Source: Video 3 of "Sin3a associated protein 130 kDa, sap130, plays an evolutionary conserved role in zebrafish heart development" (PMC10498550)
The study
The authors study zebrafish carrying mutations in sap130a or sap130b, genes for a protein associated with the chromatin-modifying SIN3A/HDAC complex, and ask what these genes do in the developing heart.

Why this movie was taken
It is one of five recordings of ventricular contraction used to estimate chamber volumes and heart function. A live, anaesthetised embryo 48 hours after fertilisation was mounted in agarose in lateral view and filmed by light sheet microscopy. Tg(myl7:EGFP) labels the heart with green fluorescent protein, shown here in greyscale. Single panel. The set covers control, maternal-zygotic sap130a mutant and maternal-zygotic sap130b mutant embryos; the file has no descriptive caption, so the genotype is unsure (from file order, possibly a sap130a mutant). The methods give 100 frames at 50 to 75 frames per second, about 1.3 to 2 s; only about 51 frames here are distinct. No clock or scale bar is visible.

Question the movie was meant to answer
How do the size and shape of the ventricle change through the contraction cycle in this embryo?

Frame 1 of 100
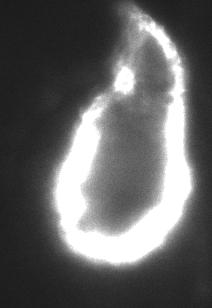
This is the embryonic heart at two days after fertilisation, when it has looped into an atrium and a ventricle but is still essentially a muscular tube one to two cells thick, lined by endocardium. Blood enters the ventricle through the atrioventricular canal and leaves by the outflow tract. With each beat, an action potential spreads through the coupled cardiomyocytes, calcium rises, sarcomeres shorten and the wall squeezes the lumen; relaxation lets the atrium refill it. The myl7 reporter marks cardiomyocytes only, so endocardium and blood are unlabelled and the lumen is seen as the dim space inside the wall. Sap130 works with a chromatin regulator, so its loss would probably affect the beat indirectly, through how many cardiomyocytes form or how well they mature; the genotype here is uncertain.

The ventricle currently holds an open, elongated lumen, enclosed by a thick muscular wall around its rounded end and tapering to a thinner-walled neck, probably one of its openings, with a compact myocardial cluster on one side. Small inward bumps along one wall may be individual cardiomyocytes bulging into the lumen. The chamber is clearly not emptied, but one frame cannot say whether it is filling, full or already contracting. Saturated signal exaggerates wall thickness.

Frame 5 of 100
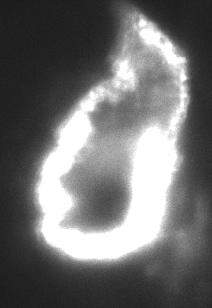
The ventricle is probably near the end of systole, and its parts no longer act together. Its lumen neither grows nor shrinks much overall: the rounded end creeps toward the neck, stalls, then starts to slip back. The wall opposite the bumpy side meanwhile thickens and pushes inward, narrowing the lumen near the rounded end, as expected if shortening cardiomyocytes thicken because their volume is conserved. The outer contour there narrows little, because the bumpy wall swings outward at the same time, so part of the motion is the chamber shifting or rotating. Its inward bumps and the notch between them sharpen, perhaps as cells bunch up.

The neck first narrows around its compact myocardial cluster. It then loosens as the facing wall thins and looks beaded, the cluster spreads out, and the basal lumen widens. Basal myocardium may be starting to relax, although myocardium moving through the light sheet could mimic both thickening and thinning. The inward movement starts gently and quickens in the second half of the interval. Faint reporter signal appearing beside the contracting wall may be neighbouring, out-of-focus atrium. No ejection can be seen directly.

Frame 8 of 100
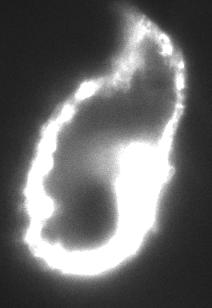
The ventricle is now filling. Its rounded end moves steadily away from the neck, the bumpy wall travels outward and thins, and the lumen lengthens and opens widely toward the neck, most of all in the last frame step. The opposite wall shifts inward together with its outer edge, so this part of the motion is the chamber swinging sideways and not a squeeze.

The thinning suggests relaxed cardiomyocytes being stretched as blood enters. Most bumps flatten into the wall, but one large inward bulge persists, so it may be a cell or cell group protruding into the lumen. The opposite wall stays thick, perhaps because the light sheet grazes it obliquely.

Reporter-positive tissue beside that wall brightens, draws close, then disappears from view. This could be the atrium, full and lying against the ventricle, which then shrinks away as it contracts and empties, although tissue crossing the focal plane would look similar.

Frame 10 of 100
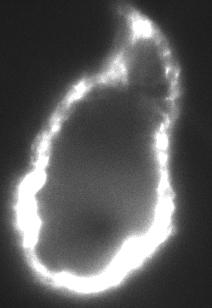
The ventricle is filling quickly, and this interval is the strongest evidence so far for diastole. Both side walls now move outward together while the rounded end keeps moving away from the neck, so the chamber is truly expanding and not just swinging. Incoming blood, probably driven by atrial contraction, would stretch the relaxed cardiomyocytes. Much of the bumpy wall thins to a beaded layer, and its large inward bulge flattens into a still-thick segment, as expected if bunched cells are being spread out.

The opposite wall loses most of its thickness in a single frame step, then thins more gently. Its cells probably did not stretch that much so fast, which supports the idea that the light sheet had been grazing this wall obliquely; lumen area alone would therefore overstate the volume gain. A thick shoulder remains near the rounded end.

The neck does not widen with the chamber. A myocardial corner and a faint strand opposite it now mark off its lumen, possibly the border of a canal, though inflow or outflow is unclear.

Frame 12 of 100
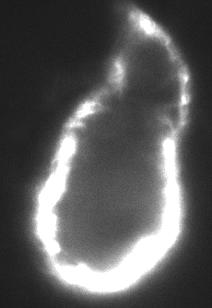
The ventricle has probably passed its fullest state and entered systole. Its base now moves toward the almost stationary rounded end, so the ventricle proper shortens, and its lumen narrows as the bumpy wall swings inward. This begins near the neck, where the rounded shoulder straightens; the lower part of that wall follows mainly in the second half of the interval.

Shortening cardiomyocytes would thicken as they pull the wall in, and the thin layers on both sides do become thick, including the stretched patch between the bumpy wall and the rounded end. Some thickening could still come from myocardium crossing the light sheet. The opposite wall shifts outward, so the chamber is also swinging.

The neck widens as the ventricle narrows, with its thin wall bowing outward, as if receiving ejected blood. That favours the outflow tract, with the corner and strand near its border, although a refilling atrial side remains possible without visible blood flow.

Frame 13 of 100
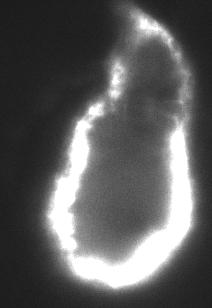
The ventricle continues into systole, squeezing across its width more than along its length. The bumpy wall sweeps inward in this single frame step, and the rounded end begins to rise. The opposite wall moves outward, so much of the motion is still swinging. But it moves less than the bumpy wall, so the lumen does narrow modestly.

The opposite wall thickens, and the bumpy wall's outer face becomes stepped, as if shortening cardiomyocytes are bunching. Its inner notch travels with the wall, so it is probably a stable border between cells or cell groups. The thin join near the rounded end also fills in, although tissue entering the light sheet could contribute.

The base now moves back toward the neck, so the earlier lengthwise shortening was not sustained and may partly have been rocking. The faint strand moves with it, consistent with attachment at the ventricular border. The neck shortens without clearly widening further, so this step adds no support for its receiving ejected blood.

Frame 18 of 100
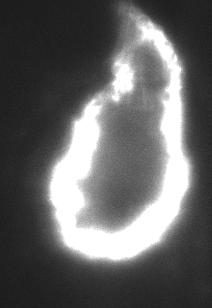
The ventricle is now clearly in systole, and it shortens as well as narrows, losing about a third of its visible lumen area. The rounded end rises steadily toward the neck, faster than the base retreats, while the myocardium thickens around most of the chamber. The opposite wall no longer swings outward, so the smaller lumen is better explained by squeezing than by sideways motion. Shortening cardiomyocytes would produce this pattern, although myocardium shifting through the light sheet could add to the thickening.

The bumpy wall thickens mainly inward. Its lower bulge and notch sharpen late in the interval, just as a smaller step appears in the opposite wall near the base, so the bunching probably follows cell shortening.

The neck stays wide at first, then loses nearly half its lumen: the myocardial cluster moves in first, then the facing wall moves in and thickens. Staying open during early ejection and narrowing afterwards suits an outflow tract that contracts last. An atrioventricular canal should already be tight while the ventricle contracts. At this age calcium activation is known to run from the atrioventricular canal to the outflow tract, slowing again there (PMC2430899). The ventricle still holds considerable lumen, so emptying is incomplete.

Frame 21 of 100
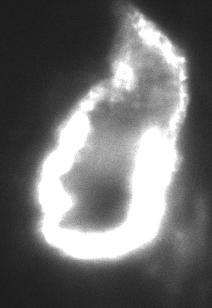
The ventricle squeezes its distal half while its base opens, so contraction has probably reached its late phase, with basal cardiomyocytes relaxing or being stretched first. The wall opposite the bumpy side hardly moves at first, then thickens and sweeps inward. The bumpy wall travels outward with it and the rounded end shifts sideways without rising further, so swinging accounts for much of the motion. The distal lumen and outer contour still narrow modestly, consistent with some real squeezing.

Near the neck, the facing wall bows outward and abruptly becomes a thin, beaded layer. The thick wall now ends in a blunt edge beside it, too sudden for stretching alone, so myocardium has probably crossed the light sheet. A haze across the mid-lumen likewise suggests out-of-focus wall approaching in depth.

This pattern, including the faint neighbouring tissue, repeats frame 5, 16 frames later. It is therefore a recurring part of the beat, at the end of systole.

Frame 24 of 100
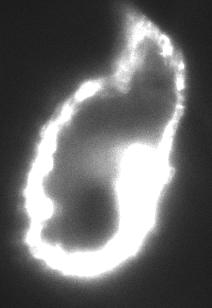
The ventricle has returned to filling: it lengthens and widens much as it did between frames 5 and 8. The rounded end moves away from the neck and the bumpy wall travels outward, both fastest in the last step. The bumpy wall thins and its bulges soften into lower mounds, as expected if relaxed cardiomyocytes are being stretched by incoming blood.

The opposite wall does not join in. Its inner face swells into the lumen while its outer edge barely moves at first, then the wall shifts sideways. Neighbouring, probably atrial, myocardium again brightens, comes up against it and vanishes just as expansion quickens. That order fits atrial contraction driving filling, although both walls could simply be crossing the light sheet.

In the neck, the compact cluster draws out into a continuous wall around a clearer lumen. The beat repeats every 16 frames. At the stated 50 to 75 frames per second that is 0.21 to 0.32 seconds, or about 190 to 280 beats per minute. Control embryos of this age beat near 176 per minute in another study (PMC8558220), so the slower end is more believable.

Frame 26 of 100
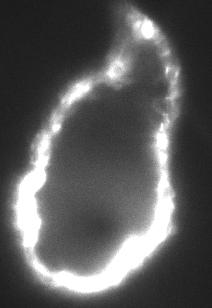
The ventricle is in rapid filling again, at the same point of the beat as frame 10. Its rounded end moves away from the neck while its base draws back toward it, and both side walls move outward, so the chamber lengthens and widens together. The haze across the mid-lumen fades too, probably because the wall above or below is moving away, which would mean expansion in depth as well.

The opposite wall again loses most of its bulk in the first frame step, leaving a shoulder near the rounded end. Its length does not grow enough for stretching alone to explain this, so the light sheet probably stops grazing it as the chamber swells. Thinning of the bumpy wall near the base and rounded end is more gradual and fits stretched cardiomyocytes, while its middle segment stays thick.

The neck's outer wall moves slightly inward, and the strand reappears opposite the corner. Yet the neck's lumen clears and enlarges, so it is not visibly emptying into the ventricle as a simple inflow reservoir would. It may be relaxed outflow myocardium drawn along by the swelling chamber.

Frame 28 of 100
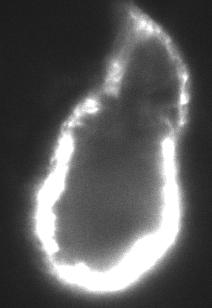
The ventricle passes from filling into systole, as it did between frames 10 and 12, so this onset pattern is a reproducible part of the beat. The basal end of the bumpy wall pulls in first, moving toward the rounded end, which barely shifts; the lower part swings in mostly during the second frame step. In the 48-hour zebrafish ventricle, activation is known to travel from the atrioventricular canal to the outflow tract (PMC2430899). The base-first order would fit a canal opening near this base, but no canal is identified in this plane and rocking could mimic the order.

Both side walls thicken near the base and the stretched segment near the rounded end fills in, as expected of shortening cardiomyocytes, perhaps helped by tissue entering the light sheet. The opposite wall moves outward, but less than the bumpy wall moves in, so the lumen does narrow.

The neck enlarges by roughly a fifth as its thin outer wall bows out and the base descends. Dim breaks open on both sides at the strand's level, supporting a ventricular border there. Swelling while the ventricle begins to contract favours an outflow tract taking ejected blood, although no flow is visible.

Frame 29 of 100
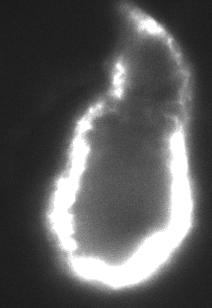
The ventricle continues into systole, narrowing mainly across its width and repeating the step into frame 13, again 16 frames later. The bumpy wall moves inward along its whole length while the opposite wall moves outward by a smaller amount. The chamber is therefore swinging as a whole, but its lumen still loses roughly a tenth of its width.

The bumpy wall thickens along its lower half and its outer face becomes stepped, while its inner notch is carried along. That this recurs at the same phase supports cardiomyocytes shortening and bunching at fixed borders, although tissue entering the light sheet could recur just as regularly. The rounded end rises only slightly and the base of the opposite wall slides toward the neck, so lengthwise shortening has not yet taken hold.

In the neck, the thin outer wall dims and blurs and the facing segment becomes an isolated, compact cluster. This myocardium is probably leaving the light sheet, since the neck does not widen enough for stretching to explain it.

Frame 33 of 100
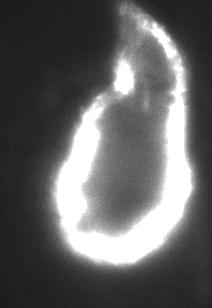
The ventricle moves into the stage of systole where it shortens as well as narrows, as it did by frame 18. Its rounded end rises steadily toward the neck, while the mid-chamber lumen loses roughly 15% of its width. The outer contour narrows much less, so the side walls thicken mainly inward, as expected when shortening cardiomyocytes conserve their volume. The opposite wall's outer face stays nearly still, so swinging explains less of this change than in the previous step. On the bumpy wall, the lower bulge and notch sharpen as thickening proceeds, supporting bunching at fixed borders.

The neck follows late. It is still fully open a frame into the interval, then its cluster becomes compact and moves inward while the facing wall thickens and brightens. Outflow myocardium contracting after the ventricle fits this order better than an atrioventricular canal, which should be narrow from the start of ventricular contraction. Wall re-entering the light sheet could add to it. A faint lengthwise streak in the neck lumen may be approaching out-of-focus myocardium. The ventricle still holds substantial lumen.

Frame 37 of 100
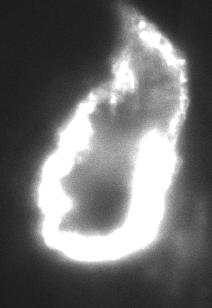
The ventricle passes from late systole toward relaxation, repeating the frame 18 to 21 pattern. Its rounded end rises slightly, stalls, then slips back as the wall opposite the bumpy side thickens and sweeps inward over the last two frame steps. The bumpy wall moves outward with it, so the chamber is swinging. Even so, the distal lumen loses roughly 15% of its width while the outer contour narrows only slightly, and the lower bulge and its notch sharpen, consistent with cardiomyocytes still bunching there.

The earlier neck streak multiplies into beaded strands across the neck lumen, then blurs away as the neck widens a little and its facing wall thins and bows outward. These strands are probably myocardium of the neck's wall above or below, drawn into the light sheet as the neck constricts. The neck is at its tightest here, with the ventricle at its smallest, and a haze still fills it as it begins to loosen. Being tightest at the end of ventricular systole fits an outflow tract that contracts last better than an atrioventricular canal, though sideways rocking could also carry tissue through the sheet.

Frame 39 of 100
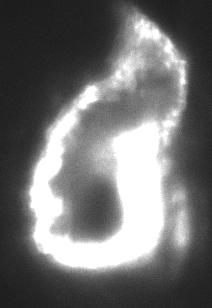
The ventricle is starting to refill, and its basal half relaxes or is stretched before its distal half. The basal part of the bumpy wall loses about a third of its thickness and straightens as it moves outward, mostly in the last frame step, while the lower bulge and notch stay sharp and are simply carried along. The lumen opens near the neck and the rounded end moves slightly away from it, but the distal lumen's width barely changes. So far this is more lengthening and swinging than widening. A dim gap opens in the bumpy wall's thick segment just before it thins, so tissue leaving the light sheet probably adds to the apparent stretch.

The opposite wall swings inward and thickens, ending in a slanted edge, as if more obliquely grazed. Neighbouring, probably atrial, myocardium brightens beside it before the main basal opening, then condenses into a strip. That order again suits atrial contraction driving filling. The neck cluster loosens into a continuous wall, consistent with relaxation there.

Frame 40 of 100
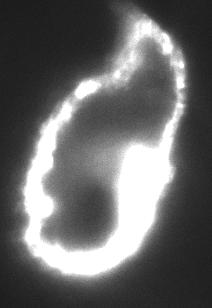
The ventricle now fills in earnest, and widening joins the lengthening seen in the previous step. In this single frame step the bumpy wall moves outward and the rounded end moves further from the neck. The visible lumen area grows by about a quarter. The distal lumen widens by only about a tenth and the base by about a seventh. The largest gain is just below the base, where the thick opposite block also retreats and exaggerates it. The outer contour likewise widens most in the basal half, which supports basal myocardium yielding first. The basal half of the bumpy wall keeps thinning into beaded segments, as expected of relaxed cardiomyocytes being stretched, while the lower bulge and notch persist.

The opposite wall tilts: its basal part moves outward as its distal outer face draws in, rounding off the squared corner. Its thick block retreats toward the rounded end, leaving a thin wall continuous with the neck. That is too abrupt for stretching alone, so myocardium is probably leaving the light sheet.

Neighbouring, probably atrial, tissue vanishes although the adjacent distal wall recedes from it, so contact cannot simply explain its loss. Atrial contraction or movement out of focus remains possible.

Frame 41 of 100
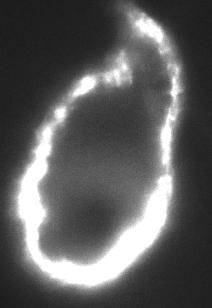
The ventricle fills rapidly, and its distal half now joins the expansion that began at its base. Both distal side walls move outward while the rounded end descends and the base draws slightly back toward the neck. The outer contour widens by roughly a tenth, but the mid-distal lumen widens by more than half. Most of that difference comes from the opposite wall, whose thick block loses about half its thickness and also becomes shorter. Stretched cardiomyocytes would lengthen as they thin, so the light sheet has probably stopped grazing this wall obliquely, and the lumen overstates the volume gained. The mid-lumen haze fades too, consistent with expansion in depth.

The basal bumpy wall stretches into separated beads, while its lower bulge and notch soften, as expected if bunched cells relax last.

In the neck, the wall beside the cluster breaks, leaving a myocardial corner, as the outer wall moves inward. The neck's lumen does not shrink while the ventricle takes in this blood, so the neck is probably not the chamber emptying into it. The break may be myocardium leaving the sheet.

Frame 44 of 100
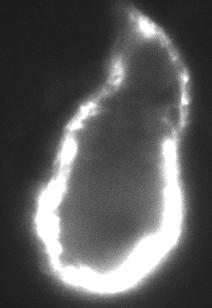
The ventricle completes filling and then starts its third visible systole. In the first frame step, the rounded end still descends while the bumpy wall barely moves, and the chamber reaches its largest lumen. The basal part of that wall then pulls in and its shoulder straightens, and only in the last step does the lower part sweep inward. This base-first order has now recurred in three beats, so it is a stable feature. Excitation entering near the base would fit, though rocking could still produce it.

The opposite wall thickens first at its base, then moves outward by less than the bumpy wall moves in. The chamber therefore swings while its lumen narrows by roughly a seventh to a fifth from its fullest width, except near the rounded end, which narrows less. Thickening is not uniform: a dim gap opens within the basal bumpy wall, where cells may be stretched by contracting neighbours or leaving the light sheet.

The neck lumen widens as its thin outer wall bows outward. Received ejected blood would explain widening that accompanies the first ventricular squeeze, which again favours an outflow tract.

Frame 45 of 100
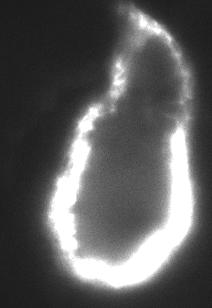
The ventricle moves further into systole, repeating the steps into frames 13 and 29, so this phase has now recurred twice at 16-frame spacing. The bumpy wall sweeps inward along its whole length while the opposite wall's inner face moves outward about half as far and its outer face nearly as far. Most of the motion is therefore swinging. The lumen still loses 6 to 9% of its width in the body of the chamber and about 14% near the base, so a real squeeze is under way.

The basal bumpy wall changes most in structure: its separated beads merge into a continuous thick band, as expected if stretched cardiomyocytes are now shortening, though myocardium entering the light sheet could also fill the gaps. The notch travels with the wall and sharpens, again suggesting a stable cell border. The rounded end and the base of the opposite wall both shift toward the neck, so this is mostly displacement rather than lengthwise shortening.

The neck's lumen hardly widens while its thin outer wall dims and blurs, so myocardium leaving the sheet explains this better than stretching by blood.

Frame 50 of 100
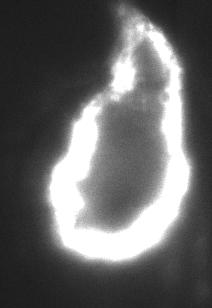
The ventricle shortens as well as narrows, the same stage of systole seen by frames 18 and 33. Its rounded end rises toward a nearly stationary basal shoulder, so the chamber loses roughly 14% of its length between them. This is better evidence of true shortening than the previous shift. The rise is fastest at first and slows over the last two frame steps, as if contraction is approaching its limit.

The mid-lumen narrows by about 15% while the outer contour barely changes, because the walls thicken mainly inward. The rounded end thickens too, as expected of shortening cardiomyocytes conserving volume, though oblique sectioning could add to this. The lower bulge and notch sharpen late again.

The neck follows, losing about half its lumen: its cluster compacts as the facing wall thickens, while a streak appears in its lumen and then blurs. This delay, seen in all three beats, fits outflow myocardium contracting last. Faint, probably atrial, signal reappears beyond the distal wall. Considerable ventricular lumen remains, about half the area it had when fullest.

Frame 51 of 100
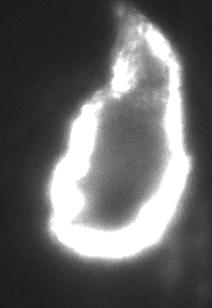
The ventricle reaches the end of systole, with its distal half still tightening slightly while its basal half begins to yield. In this single frame step the distal part of the opposite wall sweeps inward, and the lumen there narrows by roughly 6 to 7%. Its inner and outer faces move almost together, so displacement outweighs thickening. The lower corner of the bumpy wall pushes outward and the rounded end shifts sideways, so part of this is swinging. But the bulge itself hardly moves, so a small narrowing is probably real. The rounded end rises only slightly and the total lumen area barely changes, which fits contraction nearing its limit.

Nearer the base, the opposite wall thins slightly and its lumen widens a little, perhaps as distal cells still shorten against relaxing ones. The outer face kinks where the two regions meet.

The neck cluster loosens and beaded strands spread into its lumen, as before frame 37, while the neck itself remains close to its narrowest. Its myocardium may be starting to relax, though wall crossing the light sheet would look alike.

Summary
The embryonic ventricle is a thin muscular sac. Its coupled cardiomyocytes shorten to squeeze the lumen, then relax and are stretched by incoming blood. The beat repeats every 16 frames, about six times in the file. At the stated 50 to 75 frames per second this means 0.21 to 0.32 seconds, or roughly 190 to 280 beats per minute, with the frame rate the main uncertainty. Filling is brief: the rounded end starts to slip away from the neck around frames 5, 21 and 37, the basal wall yields first, and the lumen then doubles in area over about four frames, peaking at frames 10, 26 and 42. Systole starts in the next frame step, when the basal part of the bumpy wall pulls in first. The whole chamber swings at frames 13, 29 and 45, then shortens as its walls thicken inward by frames 18, 33 and 50, so contraction takes about half the beat. Around frames 5, 21, 37 and 51 the distal half still tightens while the base reopens. The neck widens as the ventricle starts to contract, stays open through early ejection and constricts last. Faint, probably atrial, myocardium appears beside the ventricle before rapid filling and vanishes as it quickens, which fits atrial contraction driving it. Lumen remains throughout.

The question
The movie answers this partly. The ventricle changes from a long, broad, thin-walled sac when full (frames 10, 26, 42) to a shorter, thick-walled chamber at the end of systole (frames 2, 18, 34, 50). In this plane the lumen loses roughly half its area. It shortens by about a quarter, and narrows by over a third at mid-chamber and about half near the rounded end. The outer width falls by only about a tenth at mid-chamber and a fifth distally. Inward wall thickening and lengthwise shortening therefore account for most of the lumen loss. Frames 5, 24 and 40 show a lopsided intermediate shape. Swinging, saturated signal, tissue crossing a single optical plane and the missing scale make volume and ejection fraction uncertain. With genotype unsure and no identified control, no sap130 effect can be inferred. Companion hearts share the tapered neck, and at least two show a similar thick block of opposite wall around late systole, so these are probably general features and not marks of this embryo.

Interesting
First, basal myocardium pulls in first (from frames 10, 26 and 42) and yields first (39–40, 51). At 48 hours calcium activation is known to run from the atrioventricular canal to the outflow tract (PMC2430899), so the order could reflect excitation entering near the base. I am confident of the sequence, less of the cause, since rocking could mimic it and the canal is not identified here. Calcium or voltage imaging, with tracked cells in three dimensions, would test it.

Second, the neck is widest during early ejection (frames 11–14, 28–30, 44–46) and tightest at the end of ventricular systole (frames 3, 19, 35, 51). An atrioventricular canal should do nearly the opposite, so the neck is probably the outflow tract, held open by ejected blood and contracting last. The known slowing of conduction there (PMC2430899) would explain the delay. Labelled red cells would show flow direction, and an endocardial reporter would show where the canal lies.

Third, one bulge and notch persist on the same wall, sharpening in systole and softening in filling (frames 18, 33, 40, 50). They may mark a stable border between cardiomyocytes, or a cell group less well integrated into the wall. I am fairly sure of the recurrence, unsure of the meaning. Mosaic membrane labelling, repeated at later ages in mutants and controls, would test it.

